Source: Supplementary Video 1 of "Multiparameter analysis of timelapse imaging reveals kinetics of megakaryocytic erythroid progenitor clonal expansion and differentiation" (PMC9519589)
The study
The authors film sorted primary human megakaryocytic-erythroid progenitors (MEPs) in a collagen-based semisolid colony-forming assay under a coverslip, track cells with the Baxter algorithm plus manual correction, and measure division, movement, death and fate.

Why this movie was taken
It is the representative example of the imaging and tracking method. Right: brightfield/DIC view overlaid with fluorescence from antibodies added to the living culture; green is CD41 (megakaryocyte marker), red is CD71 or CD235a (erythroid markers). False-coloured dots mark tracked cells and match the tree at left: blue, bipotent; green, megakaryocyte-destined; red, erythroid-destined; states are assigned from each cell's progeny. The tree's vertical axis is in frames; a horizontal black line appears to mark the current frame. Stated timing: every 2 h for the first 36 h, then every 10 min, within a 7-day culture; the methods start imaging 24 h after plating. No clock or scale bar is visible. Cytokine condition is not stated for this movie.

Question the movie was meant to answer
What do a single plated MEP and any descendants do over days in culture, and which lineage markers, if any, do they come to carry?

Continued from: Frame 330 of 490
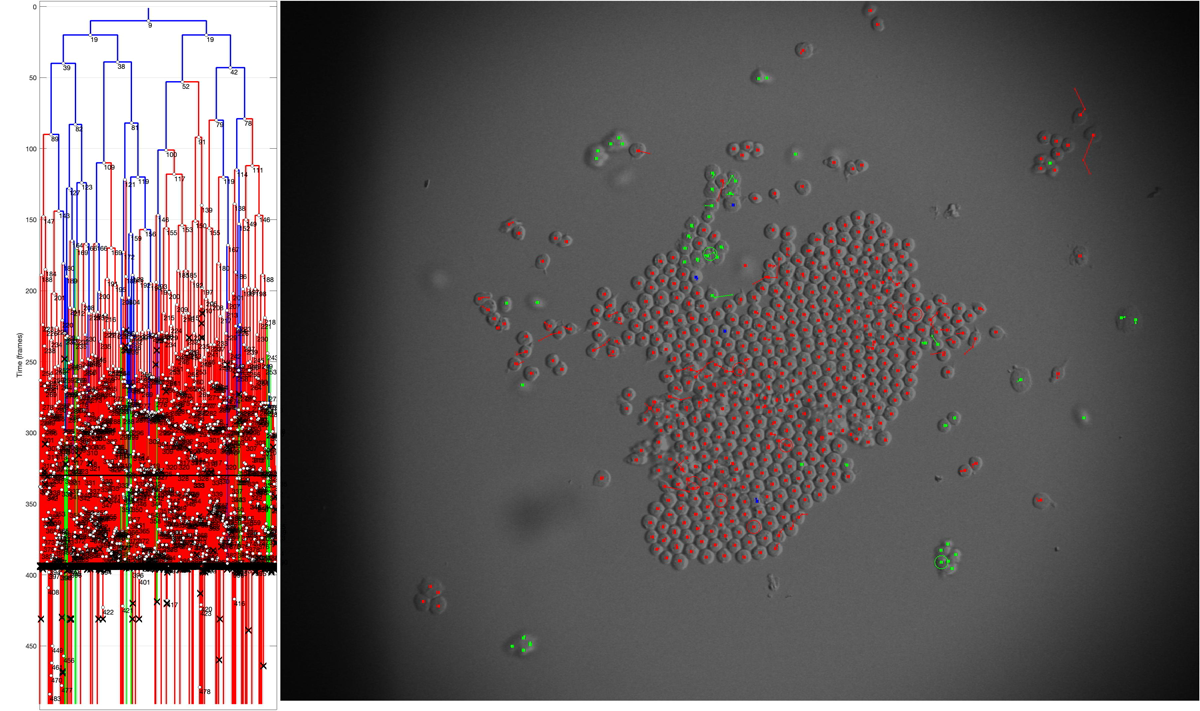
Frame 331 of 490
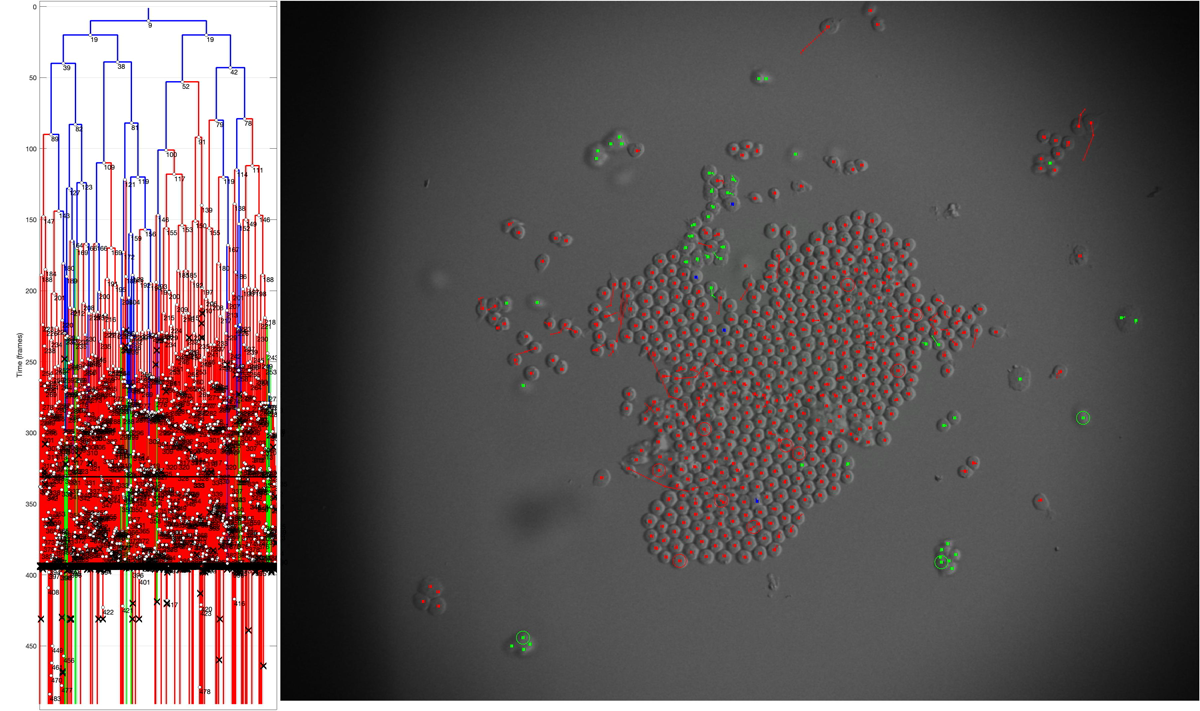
The erythroid-destined cells at the colony margin keep crawling while the packed interior holds, which strengthens the idea that crowding, rather than commitment itself, restrains movement. One lone cell above the sheet moves more than two cell diameters. On the sheet's left lobe, cells shift along the edge and fill out its upper corner, one with a drawn-out tail, though crowding makes the longest tracked step uncertain.

Contacts between these free cells look weak and reversible. The trio that had touched to the left of the sheet loosens, while a nearby chain folds into a compact group beside a megakaryocyte-destined cell. In the upper-right group, the approaching pair comes almost together. Mixing of fates thus can arise from movement as well as from local division.

At least three megakaryocyte-destined cells, one isolated at the right and one in each lower outlying cluster, carry the ring that marked the mother of the pair born at 327–328, so they are probably dividing. The enlarged far-right cell shows no renewed cleft. The four bipotent cells persist. A faint, even haze now starts to appear in the CD41 channel over the colony; it does not pick out any cell type, so neither CD41 nor CD71/CD235a staining is convincing.

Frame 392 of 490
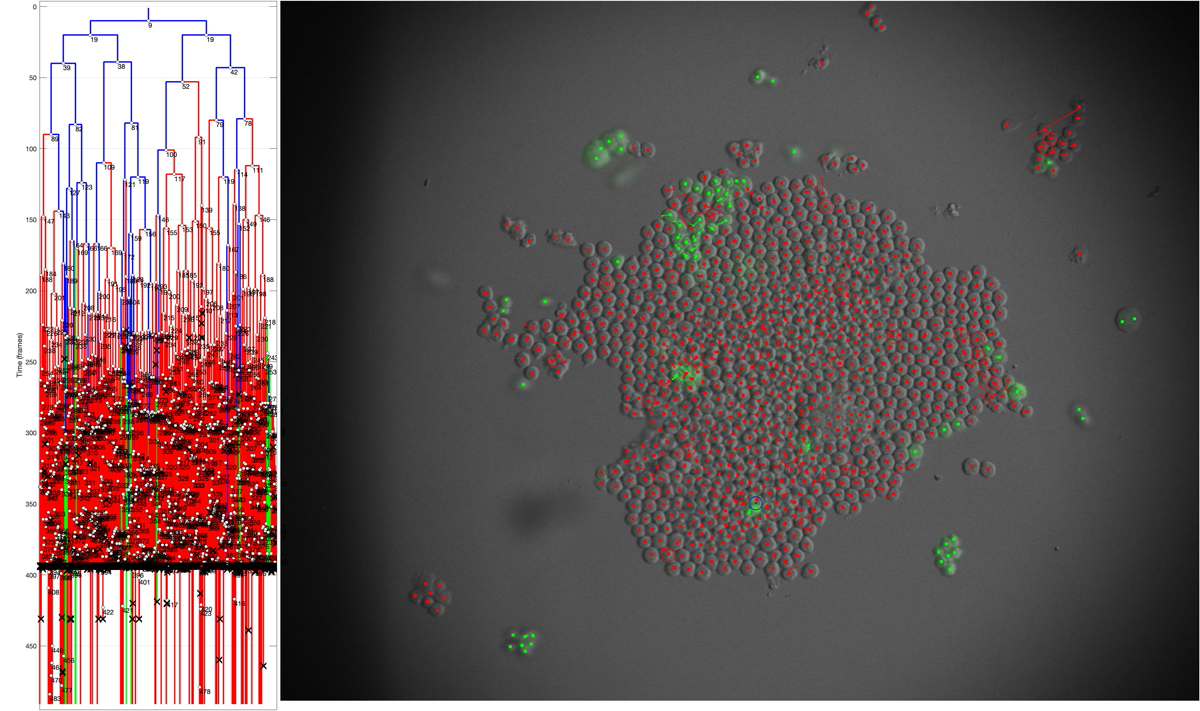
The megakaryocyte-destined branch now visibly displays CD41. Signal first stands out on the enlarged cell beside the sheet's right margin at about frames 353–359, then in the upper cluster from about 362–371, and strengthens through 392 there, in the outlying groups and in single cells. This fits integrin accumulating on maturing cells and supports the retrospective tags. True onset stays uncertain, because a haze in this channel rose abruptly over frames 330–338, together with a change in field brightness, then faded: staining or acquisition probably changed, and earlier CD41 may have gone unseen.

The enlarged far-right cell completes its return to one body. By about frames 336–340 a single smooth outline, nearly twice as wide as an erythroid cell, encloses both daughter tags, and it later gains CD41. Cleavage followed by regression in a growing CD41-bearing cell fits endomitosis, though nuclei and DNA content are not shown. The pair born at 327–328 stays two separate cells, both CD41-bearing.

The bipotent reserve falls from four cells to one. Two from the notch join the upper cluster by frame 351, and all there are replaced by committed cells by 392. The survivor, inside the sheet, coincides with CD41 signal while still tagged bipotent, so CD41 need not mean exclusive commitment, though overlap is possible. Erythroid-destined cells fill the notch, and the sheet's interior becomes smaller-celled and crowded. A few outlying erythroid-destined pairs turn lumpy and granular, as dying cells would. CD71/CD235a remains unconvincing.

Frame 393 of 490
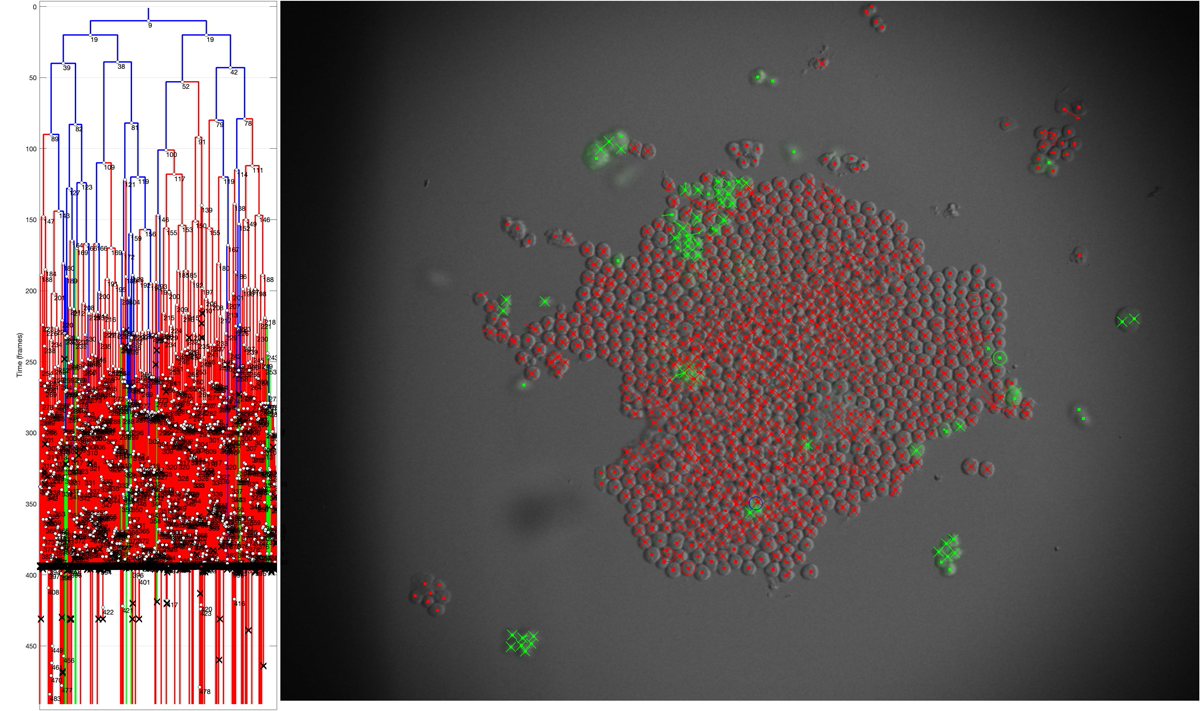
The colony is not dying, although most of its cells now carry track-end crosses. Crossed erythroid-destined cells keep their smooth outlines and close packing, with no visible blebbing, shrinkage or lysis, and crossed megakaryocyte-destined cells keep their CD41 halos. Simultaneous loss across both fates, in the crowded sheet and in isolated clusters, fits a deliberate end to most tracking, and the tree continues with only a few branches.

Crosses therefore cannot be read as deaths without a change in the cell itself, which also weakens the death reading of the earlier ones. Because bipotency is assigned from observed descendants, this cutoff could also have exaggerated the late fall in bipotent cells: a cell whose progeny are not followed cannot reveal both fates.

The bipotent-tagged cell persists beside a CD41-bearing neighbour. CD41 distribution and colony outline barely change, and CD71/CD235a remains unconvincing. From here, tagged cells no longer count the whole family.

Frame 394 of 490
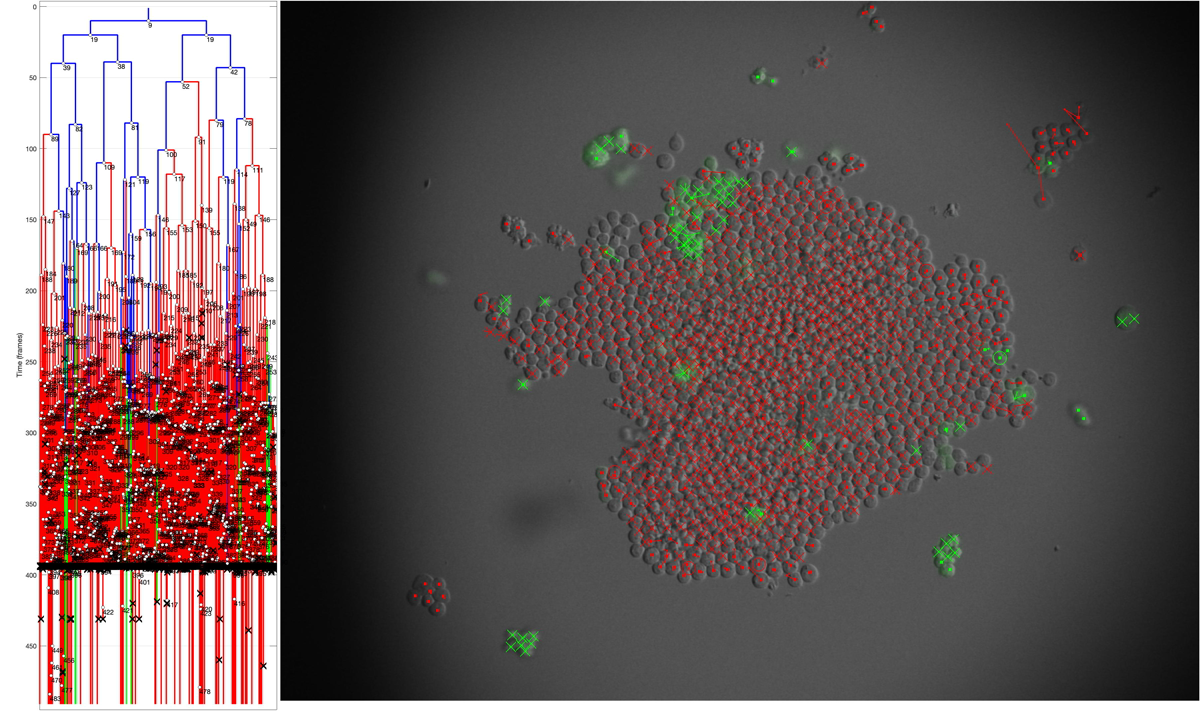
The colony changes more in this single step than in neighbouring ones, so recording probably skipped some time here. Small, tightly packed erythroid-destined cells now extend from the sheet's core into its upper half, as expected if cells divide faster than the crowded layer can spread, though some stacking is possible. Untagged cells fill out the upper left lobe and appear beside the upper CD41-bearing cluster and along the lower right edge. They are probably newly divided or relocated relatives that tracking could not link. Such a gap would explain the mass track endings better than the deliberate cutoff I suggested, and still argues against mass death.

In the distant upper-right group, a formerly separate cell seems to join while another lies newly outside, so free cells still exchange places, although the long links could be mismatches.

CD41 stays with the same clusters, at most slightly broader. The last bipotent tag is no longer evident, which may reflect lost tracking rather than commitment. CD71/CD235a remains unconvincing.

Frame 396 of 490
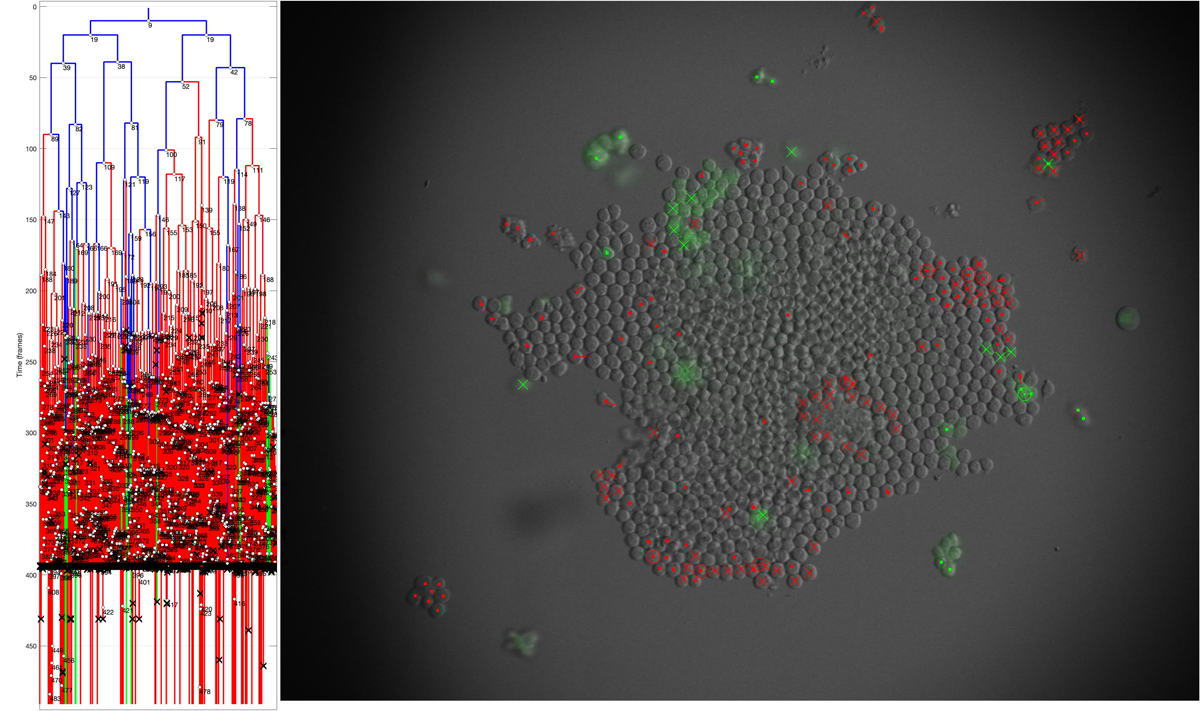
The family keeps growing as an intact colony, and this interval confirms that the mass track endings were not deaths. Most tags vanish by frame 396, yet the crossed erythroid-destined cells remain in place, smooth-edged and packed. New crosses on the right lobe, the lower edge and the distant upper-right group likewise mark intact cells; a lone granular cell at the right, crossed too, is more likely dead.

With the tags gone, the sheet shows two zones: larger, near-hexagonal cells in a spread rim, and smaller, irregular cells in the core. This fits rapid division under crowding, or smaller maturing erythroblasts, with some stacking. One fine-grained patch in the core could be cells lying out of plane or deteriorating.

CD41 marks the same clusters, plus diffuse spots within the sheet that lack megakaryocyte tags, probably unfollowed or overlapping cells. The isolated CD41-bearing body to the right remains one large round cell, nearly twice as wide as an erythroid cell. The two tracks that ended on it belonged to the halves of the division that regressed around frames 328–340, so it is a single enlarged cell rather than an overlapping pair. The enlarged CD41-bearing cell at the right margin is now hemmed in by erythroid neighbours. CD71/CD235a remains unconvincing.

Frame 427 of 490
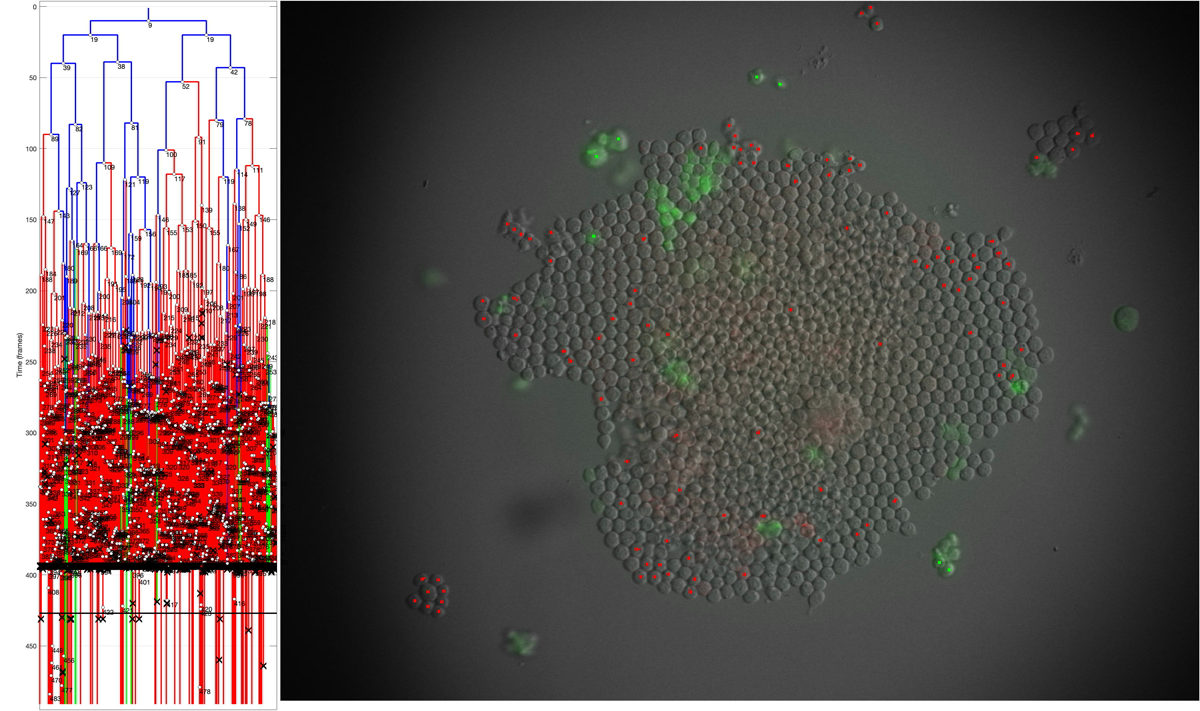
The erythroid branch now visibly displays CD71/CD235a, long after its retrospective fate diverged. Signal emerges in the sheet's core around frames 411–417 and strengthens through 427, while the single-layered rim and outlying erythroid-destined groups stay near background. Core cells may be further along in maturation, with smaller size and more surface marker, but stacking would also sum faint signal from several layers, and detection may be weaker toward the edge of the field. A haze in the CD41 channel rises over the same frames, after the recording break near 394, so fresh staining or altered acquisition could set when the erythroid signal becomes visible. The pooled label cannot say whether this is CD71, CD235a or both.

The fine-grained core patch stains strongest, followed by areas toward the sheet's lower left and lower edge. This favours piled-up erythroid cells over my deterioration alternative, although dying cells can trap antibody.

CD41 brightens in the upper cluster and now resolves individual cells, perhaps partly through focus. Where both signals coincide in the upper core, overlap is likelier than proven co-expression. The large isolated CD41-bearing cell remains single and keeps its size, so the regressed division has lasted and no new mitosis follows. The sheet also fills its left shoulder and absorbs nearby cells, so growth accompanies maturation.

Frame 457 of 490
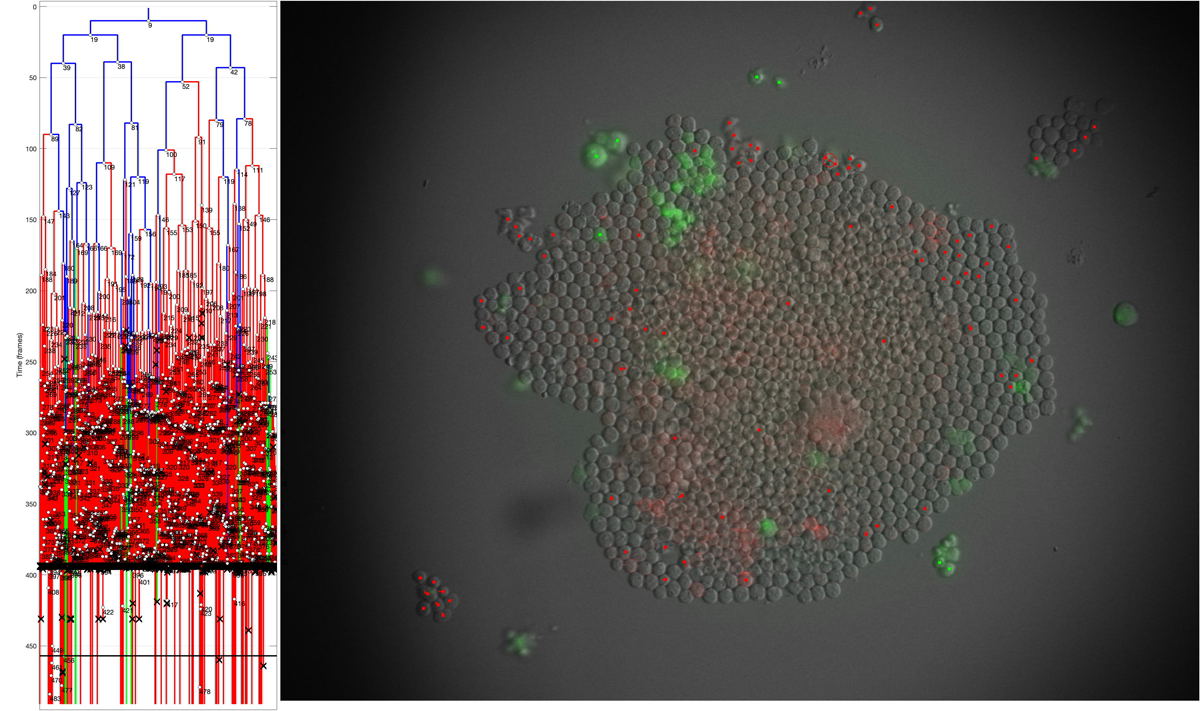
Erythroid maturation is spreading through the sheet: CD71/CD235a strengthens gradually across the core and appears in new patches. One patch, in the upper right lobe, consists of large cells that still look single-layered, so stacking alone cannot explain the signal there, and my contrast between a stained core and an unstained rim was too simple. Other patches brighten beside the upper CD41-bearing cluster and toward the lower edge, while many neighbours stay dim. Close relatives maturing together could produce this mosaic, though sparse tracking leaves that a guess. The fine-grained mound stains more strongly, consistent with piled-up erythroid cells.

Growth continues alongside maturation: crowded cells fill more of the lower-left notch and the upper border advances around the CD41-bearing cluster, whose cells shift slightly but remain together. CD41 stays largely with the same clusters, without clear spread through the erythroid sheet. The large isolated CD41-bearing body neither divides nor visibly enlarges, so it offers no new evidence for endomitosis.

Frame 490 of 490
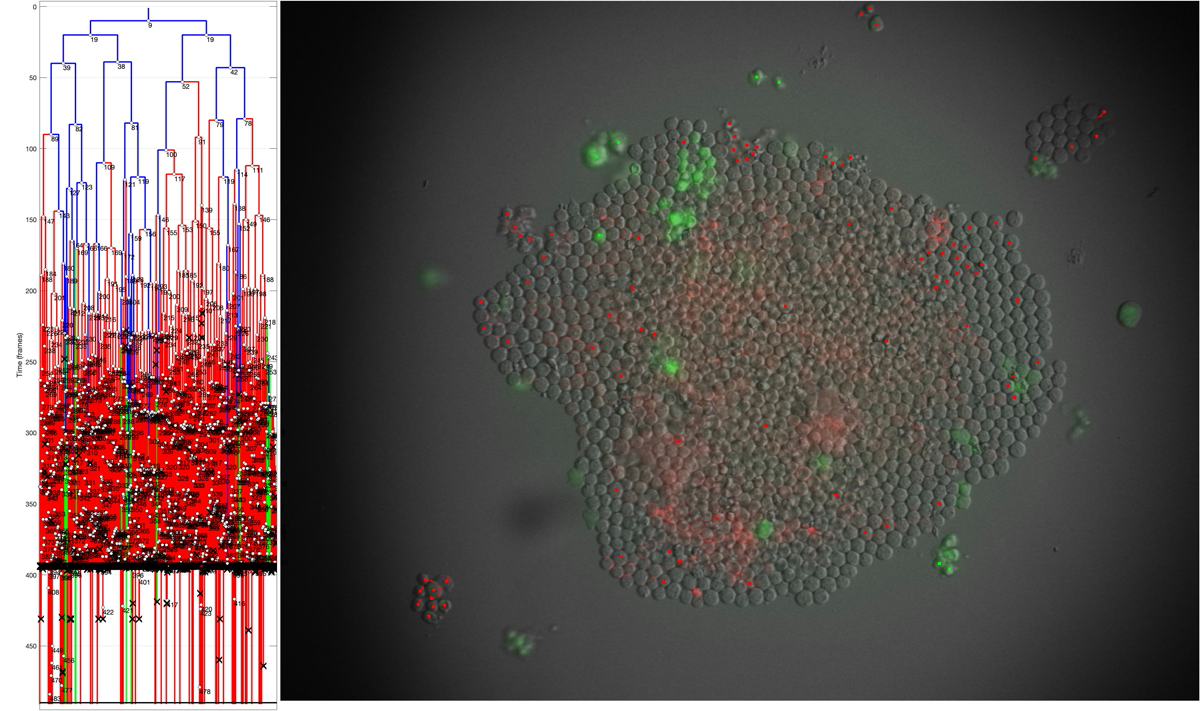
Erythroid maturation keeps advancing through the still-growing colony. CD71/CD235a strengthens across the upper core and toward the lower edge, while the rim and distant upper-right group stay dim. Small, crowded cells replace more of the larger-celled layer, although the outline expands by only a few per cent, as expected if division outpaces spreading or cells shrink with maturation.

The outlying lower-left group barely grows, from eight tracked cells to about nine after a division marked near frame 479. One of its cells roughens beside small fragments, probably dying, and its largest cell shows faint CD41-channel signal despite an erythroid tag, so tag and marker need not agree. A few small, dark-edged bodies in the core could also be dying cells.

The upper-right-lobe patch becomes smaller-celled and compact, so stacking may now contribute to its brighter signal. CD41 also concentrates at the lower end of the upper cluster and in one spot at mid-left of the core, through clustering, accumulation or focus. The large isolated CD41-bearing cell does not enlarge further or divide; its two earlier failed cleavages make endomitosis probable, but DNA content is not shown.

Overall, one MEP has produced a mixed, predominantly erythroid colony, with assigned fates diverging well before visible markers. Detection sensitivity, and staining that appeared only after breaks in the recording, leave the true delay uncertain.

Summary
A bipotent MEP builds a colony by combining division, crawling and progressive fate restriction. One tailed, unstained founder (frame 1) became eight dispersed cells by frame 63 and about 140 by 249. Bipotent cells at first roughly replaced themselves while feeding a fast-growing erythroid-destined branch. Megakaryocyte-destined cells were first assigned around frame 170, and many kept dividing afterwards. Erythroid foci, seeded by crawling cells, merged into a sheet by about frame 297, when the family held roughly 400–430 cells; growth then slowed. Megakaryocyte-destined cells gathered in separate clusters or lay alone, and a few enlarged. One of these became two-lobed at frame 270, cleaved at 322–327, and each time returned to a single body that grew large and later bore CD41. Bipotent cells fell to one by frame 392. CD41 became visible from about frames 353–371, and CD71/CD235a from about 411, spreading in patches to frame 490. Mass track endings near frame 393 did not mark mass death, because the cells stayed intact and the colony grew; later tag counts and bipotent losses are therefore unreliable. Sampling is uneven and a stretch is missing between frames 393 and 394, so I leave times in frames.

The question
The movie partly answers it. One MEP produced a mixed, predominantly erythroid colony: lineage tracking shows the divisions (frames 1–330), CD41 marks discrete clusters and single cells (392–490), and CD71/CD235a marks parts of the sheet (427–490). Proliferation and the presence of both marker classes are clear. The time of commitment is not, because tags are assigned from later progeny. Marker timing is also insecure: haze in the CD41 channel began abruptly with a brightness change at frame 330, and the erythroid signal followed the break at 394, so staining or acquisition may set when each marker appears. The pooled erythroid label cannot separate CD71 from CD235a, many rim cells remain dim, and stacking obscures the core. Late-stage kinetics and the amount of death are not resolved, and one colony cannot give typical fate frequencies.

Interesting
1. One megakaryocyte-destined cell far to the right appears to undo its own division twice. It rounds, is two-lobed at frame 270 and single at 271, enlarges, rounds again at 320–321, cleaves at 322–327, and lies under one outline by about 336–340, with CD41 later. Others divide completely, such as the pair born at 327–328. This fits endomitosis by cleavage-furrow regression, linked in other work to loss of RhoA activity (PMC3720647), and it means the tracker scored a failed cleavage as a birth. Confidence is fairly high for the second episode, moderate for the first, and ploidy is unseen. Nuclear and membrane reporters with DNA-content measurement would test it.

2. Crowding may restrain erythroid crawling: around frames 330–331 marginal cells move while packed ones hold. Confidence is moderate, since maturity could differ too. Replate sheet cells sparsely, or confine early cells, and compare speeds.

3. Erythroid marker display is a mosaic, with stained patches beside dim neighbours and a dim rim (427–490). Related cells may mature together, or crowding may promote maturation. The pattern is clear but its cause is not, because stacking adds signal and detection may fall off toward the field edge. Confocal imaging with separate CD71 and CD235a antibodies and heritable barcodes would distinguish these.

